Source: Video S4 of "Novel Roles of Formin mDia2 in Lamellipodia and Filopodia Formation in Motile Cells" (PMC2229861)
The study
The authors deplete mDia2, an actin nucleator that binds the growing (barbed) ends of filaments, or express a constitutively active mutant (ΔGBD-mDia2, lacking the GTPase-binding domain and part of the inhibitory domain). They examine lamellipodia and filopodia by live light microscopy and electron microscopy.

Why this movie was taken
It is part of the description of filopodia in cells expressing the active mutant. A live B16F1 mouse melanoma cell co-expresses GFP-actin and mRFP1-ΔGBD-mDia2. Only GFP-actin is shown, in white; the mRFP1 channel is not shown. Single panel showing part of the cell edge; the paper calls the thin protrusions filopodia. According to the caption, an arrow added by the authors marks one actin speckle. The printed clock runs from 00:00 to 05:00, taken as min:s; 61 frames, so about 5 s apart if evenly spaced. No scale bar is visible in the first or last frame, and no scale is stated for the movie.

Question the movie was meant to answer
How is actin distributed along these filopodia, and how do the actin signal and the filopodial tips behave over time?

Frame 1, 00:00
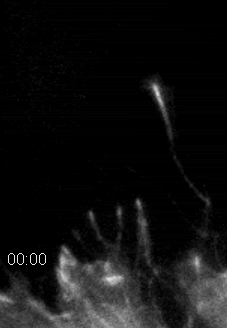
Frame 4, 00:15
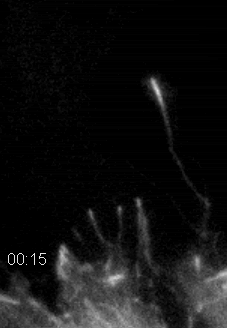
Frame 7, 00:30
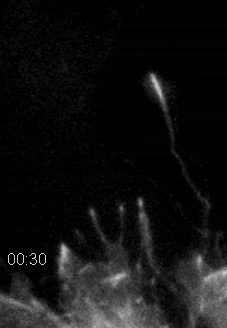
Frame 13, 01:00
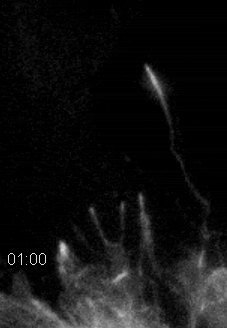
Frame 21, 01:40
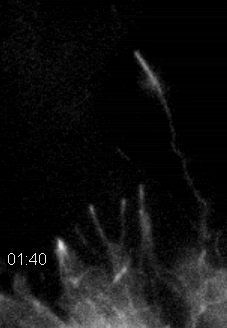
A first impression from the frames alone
The swelling that caps the tip at the start stays in place while a straight, dense actin bundle grows out of it in a new direction. Seen: at 00:00 the halo surrounds the tip. By about 01:40 the bundle projects past it, and at 05:00 the halo is still close to its original place, far behind the tip and mostly on one side of the shaft. The new segment leans further sideways than the older shaft, so the filopodium changes direction at the swelling. Known: filopodia can regrow from a former tip that has adhered, as described for myosin X-expressing cells. Inference: the swelling could be an old tip complex or tip adhesion from which growth restarted, perhaps leaving some active formin behind. It could also be only a membrane bulge filled with GFP-actin. A stationary bulge is hard to explain if membrane and bundle flow rearward together.

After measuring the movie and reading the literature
Swelling stays behind as a filopodium tip advances
In one long finger-like protrusion of one melanoma cell expressing an active actin-building protein, one side of a faint actin-containing swelling that first surrounded the tip stayed in place while the tip grew about 8 micrometres past it on a heading that turned by about 15 degrees near the swelling.

The movie shows actin in one melanoma cell whose active formin mDia2 drives unusually long filopodia. Of five protrusions I examined, one, the longest, starts with a faint wide halo around its bright tip. Five minutes later the halo sits alone on the shaft, far behind the tip.

First, what is missing or went against a strong reading. There is no membrane, adhesion or focus information for this cell. If the swelling were a special anchor, the shaft should be stillest there. It is not: it is equally still ahead of and just behind the swelling, and filopodia without swellings are as still. The right side of the swelling drifts forward, and the shaft behind it shifts sideways by several pixels, mostly early. Actin flow at the swelling itself could not be resolved.

What is seen is solid for this one case. The tip advances 85 pixels, about 8.5 µm by my calibration to Fig 6F. The swelling's left lobe does not move with it: its drift is 0.07 px/min, interval -0.23 to 1.12, while an injected drift of 1.8 is recovered correctly. It is unlikely to be glare, since the bright moving tip carries no halo. The turn is real but modest: old and new segments are nearly in line at first and 12-18 degrees apart later, with the break at or just behind the halo. The finished shaft lies on the path the tip took, so the tip itself changed course, gradually.

The most economical reading is a pocket of membrane and cytoplasm left where the tip once was. Whether it is stuck to the glass or merely a free bulge is open, and so is any causal link to the turn. Two of the first reader's ideas lack support. Restarted growth would need a stop, but the tip is advancing from the first frames; an earlier stop is unseen. Formin left behind conflicts with Fig 6F, where, near the movie's start, formin is a single compact spot at the tip and the halo is green only. No later formin image exists.

The paper shows this filopodium in Fig 6F but, in the passages read, does not discuss the swelling or the turn. The nearest result I opened is myosin X filopodia that retract, then relaunch from a former tip in a new direction, with vinculin and Arp2/3 at the turn. What remains new is small: one active-mDia2 filopodium that leaves a swelling behind without a recorded pause. Five other movies showed nothing similar, but none images actin, so the question of repetition stays open.

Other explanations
1. Free, unadhered membrane bulge filled with GFP-actin (25%). For: diffuse, reshapes, no mobility minimum at the swelling. Against: left lobe does not drift in 3.3 min.
2. True tip-adhesion restart as in myosin X filopodia (10-15%). For: former tip, left lobe fixed, turn nearby. Against: no pause or retraction; gradual turn; no markers; no local anchoring seen.
3. Residual active formin at the node (under 5%). Against: compact red only at the tip in Fig 6F; no second bundle. Not tested later in time.
4. Out-of-focus glow or display artefact (5%). Against: moving bright tip carries no halo; lateral asymmetry.
5. Debris or another cell's remnant met by the tip (5-10%). For: fixed left lobe; the tip is already inside at frame 1, so its origin is unseen. Against: it contains GFP signal and reshapes.
The turn may be unrelated to the swelling: one case cannot test cause.

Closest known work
Nearest, opened (passages): PMC5651867, myosin X filopodia in COS7 cells extend in several cycles from the former tip with changes of direction (angles measured for n = 85), with vinculin and Arp2/3 accumulating at the turns. Same: growth beyond a former tip, turn nearby. Differs: there the tip slows, retracts and relaunches with a sharp turn. Left as new: in 1 active-mDia2 filopodium, advance without a recorded pause, a gradual turn, and a diffuse GFP-actin swelling left behind.
PMC6689027 (opened, passages): formin-dependent filopodium adhesion, sustained growth under pull, pauses when unpulled. Differs: no swelling left on the shaft in the passages read.
PMC4167701 (not opened, listed): filopodia shaft integrin adhesions.
PMC8960877 (not opened, listed): twisting and buckling, another source of shaft bends.

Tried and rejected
My earlier statement that the distal shaft's stillness favours a glass anchor is withdrawn as specific evidence: filopodia without swellings are equally still, there is no mobility minimum at the swelling, and the shaft behind it shifts. My earlier statement that the whole swelling is stationary is narrowed to its left lobe. The fixed-box centroid in a check (1.1 px/min rearward) is contaminated by the bundle; the bundle-following measure with an injection control replaces it, though its interval still reaches 1.12. The halo centroid and tip finder in a check were rejected; a check's script failed and only its drift values are used; the heading list in a check breaks near the end. Early flow behind the halo is forward, and flow at the halo rows is unresolved. Searches on swellings, bulges and tip veils found no match.

